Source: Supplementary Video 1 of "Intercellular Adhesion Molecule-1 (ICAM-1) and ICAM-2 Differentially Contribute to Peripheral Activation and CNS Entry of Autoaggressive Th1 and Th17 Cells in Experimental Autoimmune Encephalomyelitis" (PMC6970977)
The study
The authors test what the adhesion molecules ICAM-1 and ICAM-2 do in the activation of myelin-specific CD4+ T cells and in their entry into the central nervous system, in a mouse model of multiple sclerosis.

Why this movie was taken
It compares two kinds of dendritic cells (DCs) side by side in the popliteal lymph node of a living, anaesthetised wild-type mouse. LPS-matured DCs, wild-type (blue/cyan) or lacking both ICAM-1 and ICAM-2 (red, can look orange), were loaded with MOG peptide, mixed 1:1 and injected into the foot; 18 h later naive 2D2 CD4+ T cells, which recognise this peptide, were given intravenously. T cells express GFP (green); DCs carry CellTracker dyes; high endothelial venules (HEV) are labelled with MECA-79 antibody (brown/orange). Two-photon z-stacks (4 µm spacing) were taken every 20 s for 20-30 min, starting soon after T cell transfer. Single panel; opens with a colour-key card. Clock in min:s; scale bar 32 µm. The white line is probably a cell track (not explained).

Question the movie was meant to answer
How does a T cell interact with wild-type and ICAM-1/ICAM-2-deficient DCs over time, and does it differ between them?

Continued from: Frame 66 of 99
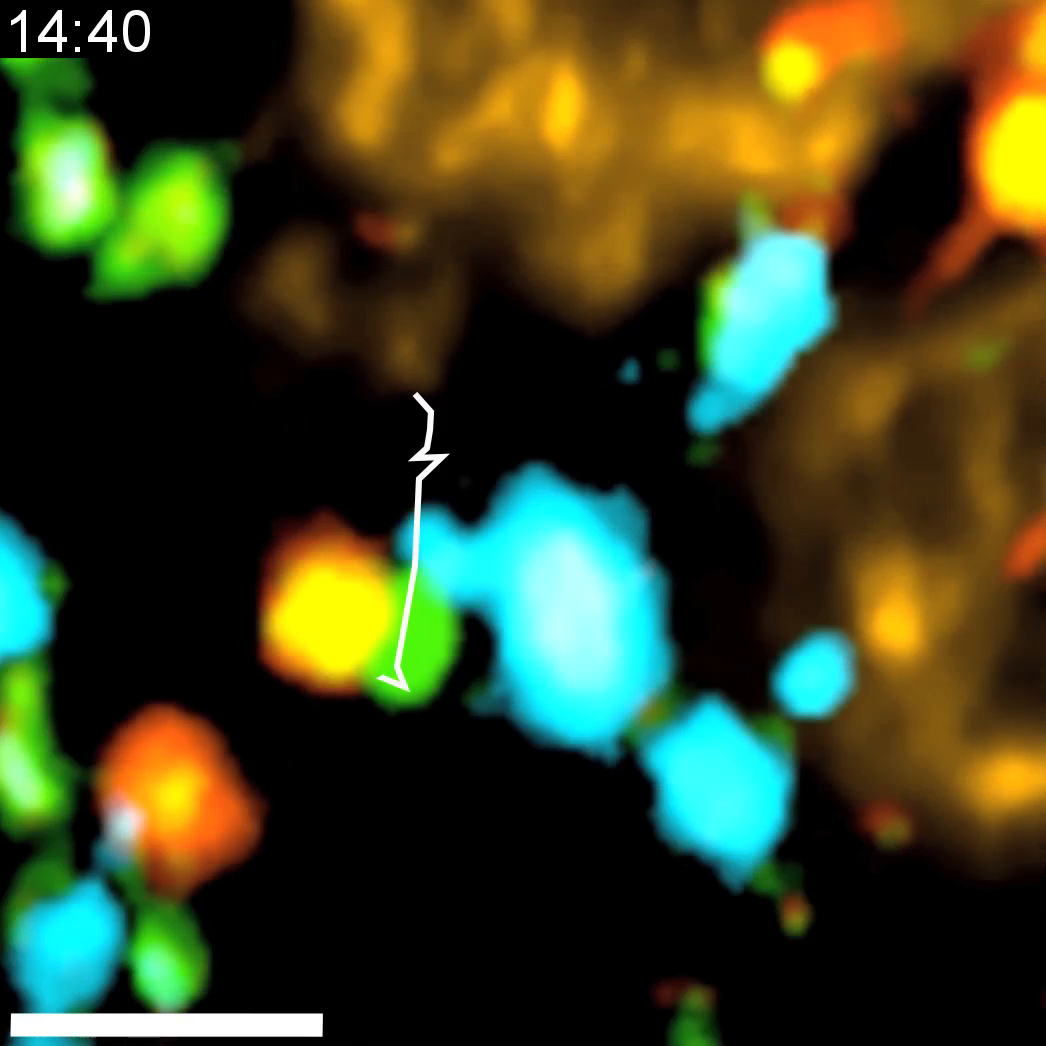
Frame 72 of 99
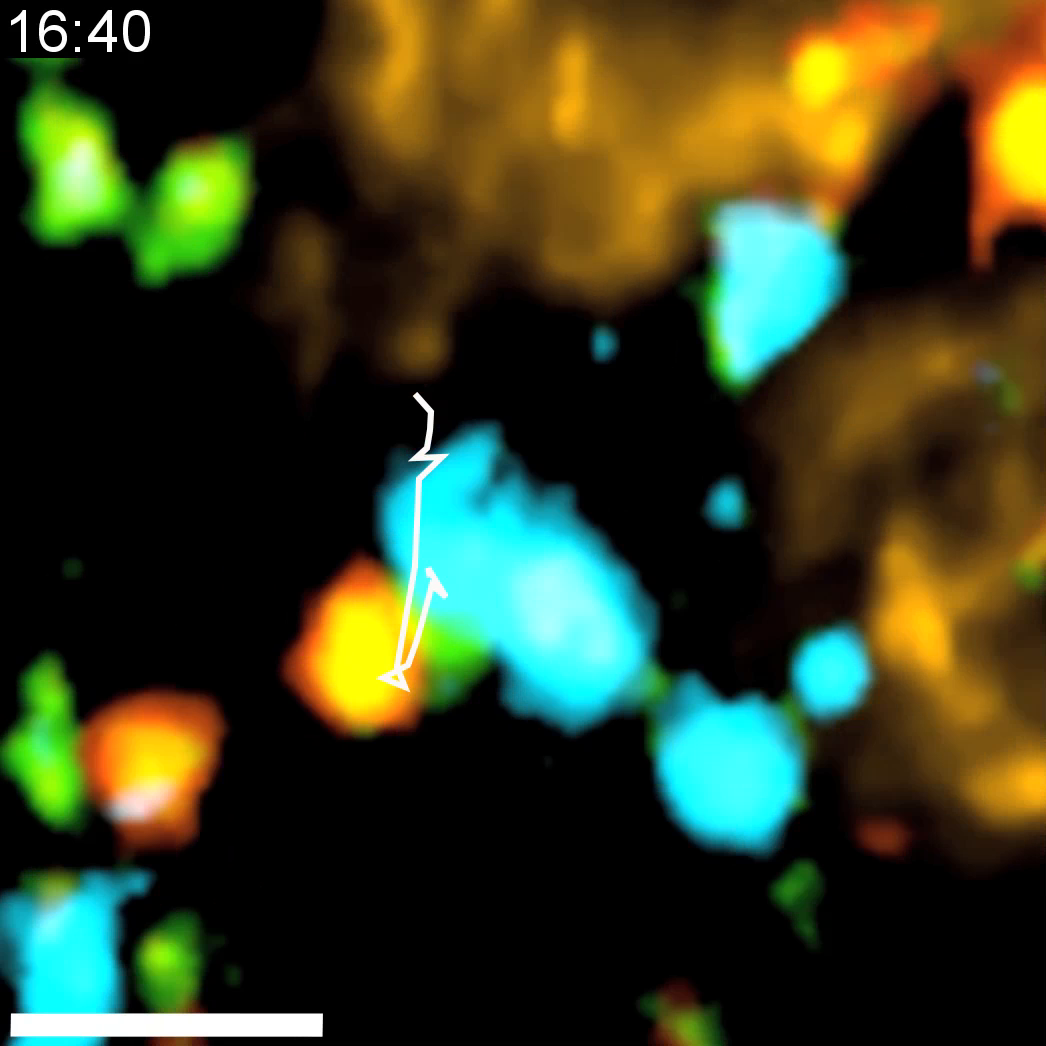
The T cell remains held between the two DCs, shuffling locally rather than escaping. It shifts about 4 µm toward the venule until about 15:40, then its free end returns close to its 14:40 position, although its upper part is by then hidden. This confinement supports the earlier stop and would suit antigen recognition, although two large neighbours could also trap it.

The wild-type DC transforms the contact by broadening its arm into a lobe that covers the T cell's upper end and continues well beyond it by 16:40. Actin-driven spreading probably enlarges the area for peptide sampling and ICAM–LFA-1 adhesion, though overlap in depth may exaggerate the wrapping. The ICAM-deficient DC narrows and shifts about 5 µm, yet stays against the T cell throughout, so its contact has apparently lasted four minutes without a break, against a little over two for the renewed wild-type one. Lacking its own ICAMs has not visibly ended that contact, but the wild-type DC may now help pin the T cell there.

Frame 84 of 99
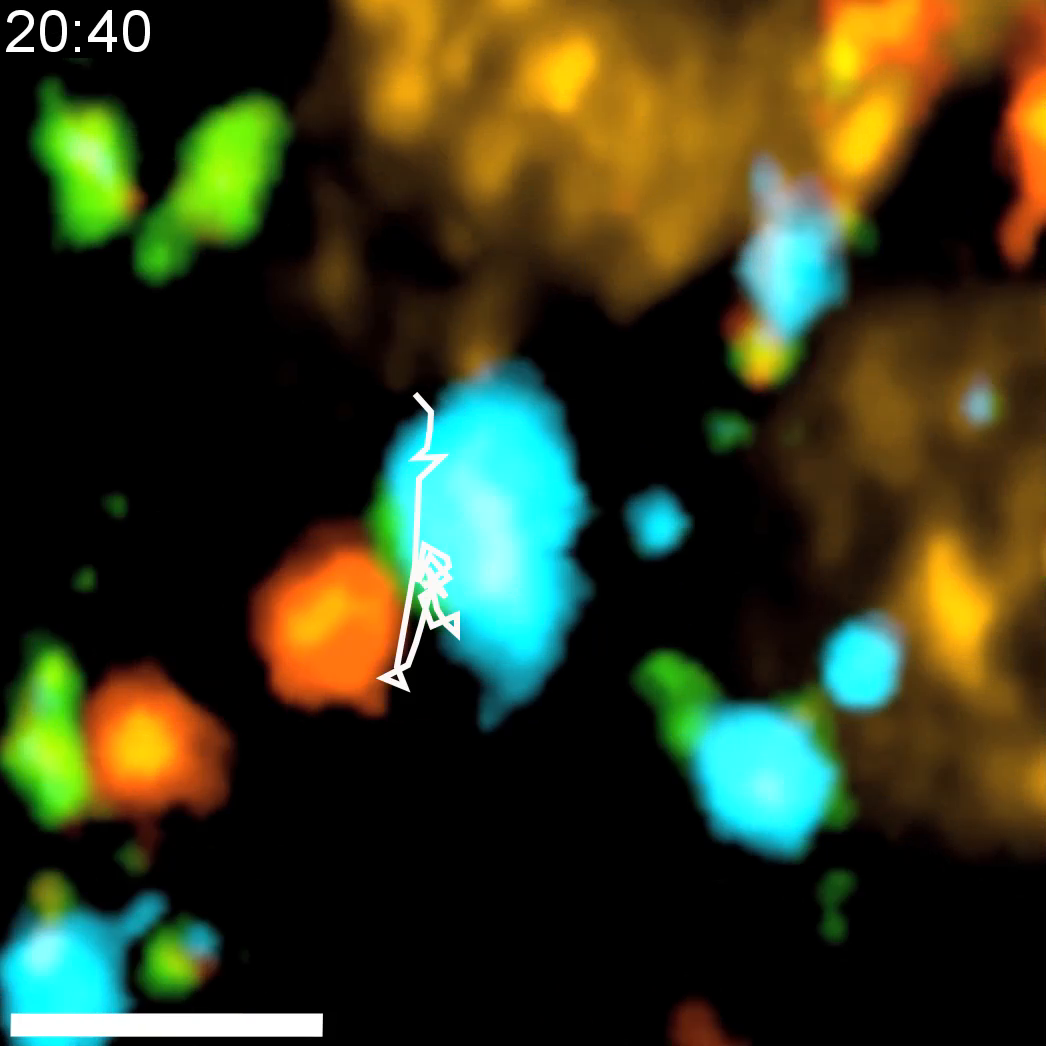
The T cell stays captive for four more minutes but is not fixed in place: what can be seen of it creeps roughly 6–10 µm toward the venule along the wild-type DC's flank, as that DC's own body shifts about 5 µm the same way. Moving with one neighbour favours adhesion, perhaps antigen-driven, over passive trapping, though part of the T cell is hidden. Around 18:00 the ICAM-deficient DC eases away until it touches little more than the T cell's edge, opening space beside it, yet the T cell does not leave the wild-type DC. The deficient DC then spreads back beneath it by 18:20–18:40 and broadens the contact. Its engagement is therefore long but less continuous than the wild-type one, consistent with ICAM–LFA-1 adhesion, though one triple contact cannot establish this.

The wild-type DC draws its arm and body into one compact oval, and the T cell now shows only as a strip between the DCs, flattened or partly hidden in depth. As the large DC shifts, the neighbouring GFP-positive body stays mainly with the smaller wild-type DC. Another remains beside a different ICAM-deficient DC throughout, so if these are T cells, both genotypes support lasting associations.

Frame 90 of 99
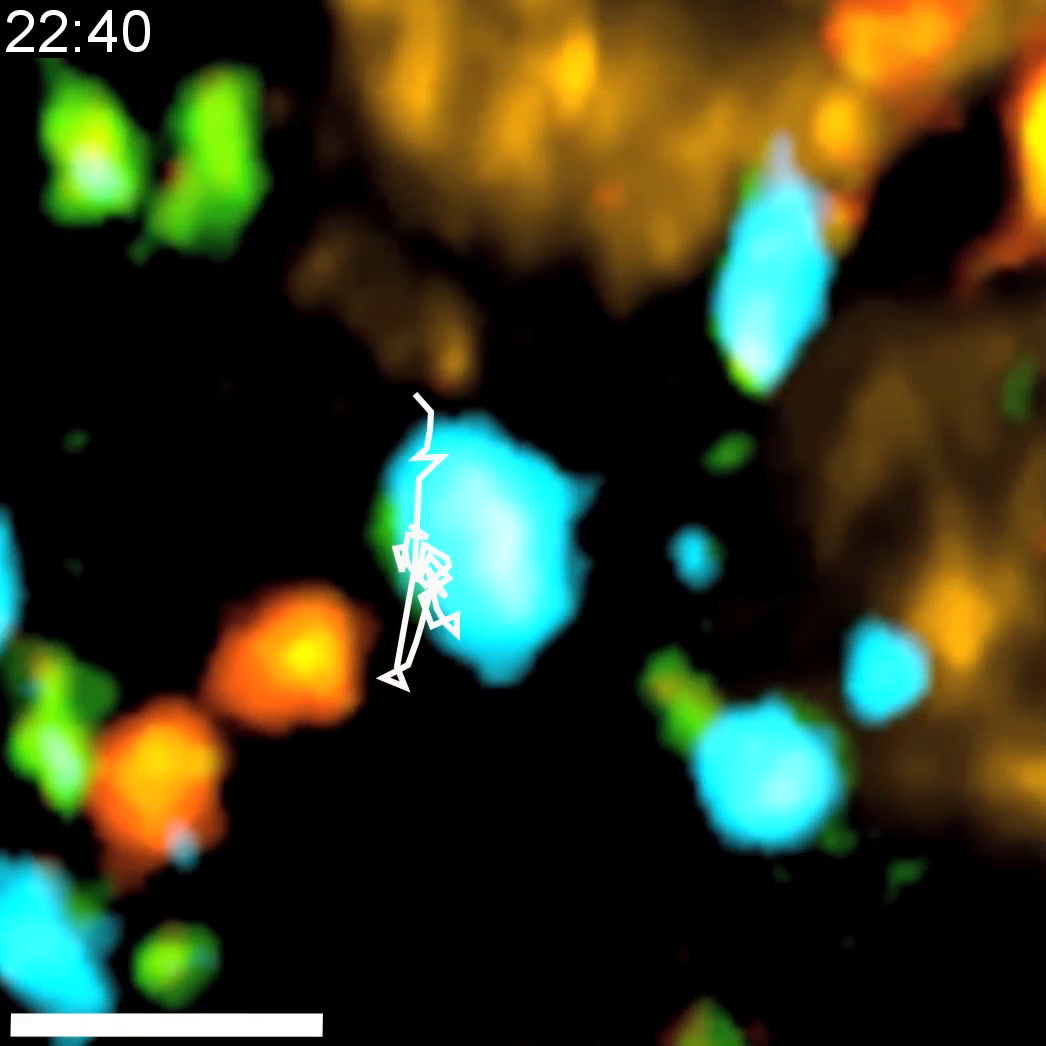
The T cell comes away from the ICAM-deficient DC but stays with the wild-type one, so being wedged between two neighbours no longer explains its hold. The deficient DC still touches it at 21:00. A gap of about 1 µm opens by 21:20, stays about that narrow through 22:00, then widens to about 4 µm by 22:40. The DC does most of the moving, backing off roughly 5 µm to lie against another ICAM-deficient DC, while the T cell shifts slightly up the wild-type flank and does not follow. The 22:00 and 22:20 images are identical, so they count as one observation.

Adhesion to the wild-type DC apparently outlasted that to its partner, as ICAM–LFA-1 bonding would predict, though its larger, partly overlapping surface could do the same. The final contacts each lasted about eight minutes, but the deficient one has ended whereas the wild-type one is still in progress at the last image, so its full length is unknown. The other GFP-positive body remains against its ICAM-deficient DC; if it is a T cell, DC ICAMs are not essential for lasting contact.

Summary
Naive 2D2 T cells search lymph node tissue for dendritic cells (DCs) displaying MOG peptide; adhesion through LFA-1 and DC ICAMs may help hold a contact once it forms. Until about 07:00 the clearest T cell stayed at a high endothelial venule tip, while DCs of both genotypes crawled, probed and regrouped around it. It then polarised, turned and left the wall (07:40-09:00). The wild-type DC extended an arm that met it by 10:40; by 11:00 it apparently touched both genotypes. It squeezed between them at 12:20-13:00, then became confined beside the ICAM-deficient DC. The wild-type arm met it again by 14:20 and broadened over it. The T cell shuffled locally, then crept roughly 6–10 µm along the wild-type flank as that DC shifted the same way (16:40-20:40). The deficient DC partly withdrew around 18:00, returned by 18:40, and separated after 21:00. At 22:40, the last image, the T cell remained against the wild-type DC. Several images are repeats of the one before, so short apparent pauses are not evidence of stopping.

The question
The movie answers this partly. The T cell scans both DCs, slows and forms lasting contacts with both. Its confinement begins with the ICAM-deficient DC as the broad contact and the wild-type DC touching at most one corner (13:20) before a gap of nearly 2 µm (13:40), so DC ICAM-1 and ICAM-2 were probably not needed for the slowing. The deficient contact ran without a break from 12:40 until after 21:00, loosening around 18:00. The wild-type contact came first (10:40 to about 12:40), resumed by 14:20 and was still in progress at 22:40. The T cell thus ends with the wild-type DC, a preference in this one case; unequal DC size and overlap in depth prevent a general conclusion. In a similar experiment with ovalbumin peptide, both DC types arrested naive CD4+ T cells equally well and contact durations were indistinguishable within the imaging window, yet conjugates lasting at least 20 minutes were about 40-46% fewer on ICAM-deficient DCs at high peptide dose (PMC6682365). A contact followed for about eight minutes is too short to test that. Nor does the movie show calcium signalling or activation.

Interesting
First, DCs drove much of the contact-making and contact-breaking: the wild-type arm advanced about 7 µm (09:20-10:20), and the deficient DC backed away (21:00-22:40). DC motility may therefore help set contact length. I am fairly sure of the movements, not of any attraction; tracking many pairs, with DC actin dynamics selectively inhibited, would test this.

Second, the T cell moved about 7 µm per 20 s while passing between the DCs, then became confined within the next minute. Peptide recognition could cause this abrupt switch, but so could crowding. In the ovalbumin system, contacts longer than about 5 minutes were antigen-specific (PMC6682365), which favours recognition here. The change in speed is clear, its cause uncertain; a calcium reporter and DCs without MOG peptide would separate these.

Third, the T cell lingered at the venule for about seven minutes before crawling away. This could be slow exit through the wall or a stay beneath the vessel's stromal sheath, where T cells in other popliteal nodes spend about 20 minutes on average, though usually crawling (PMC9715433). Confidence is low because its depth is unresolved; labelling the stromal sheath and basement membrane with finer z-steps would distinguish them.

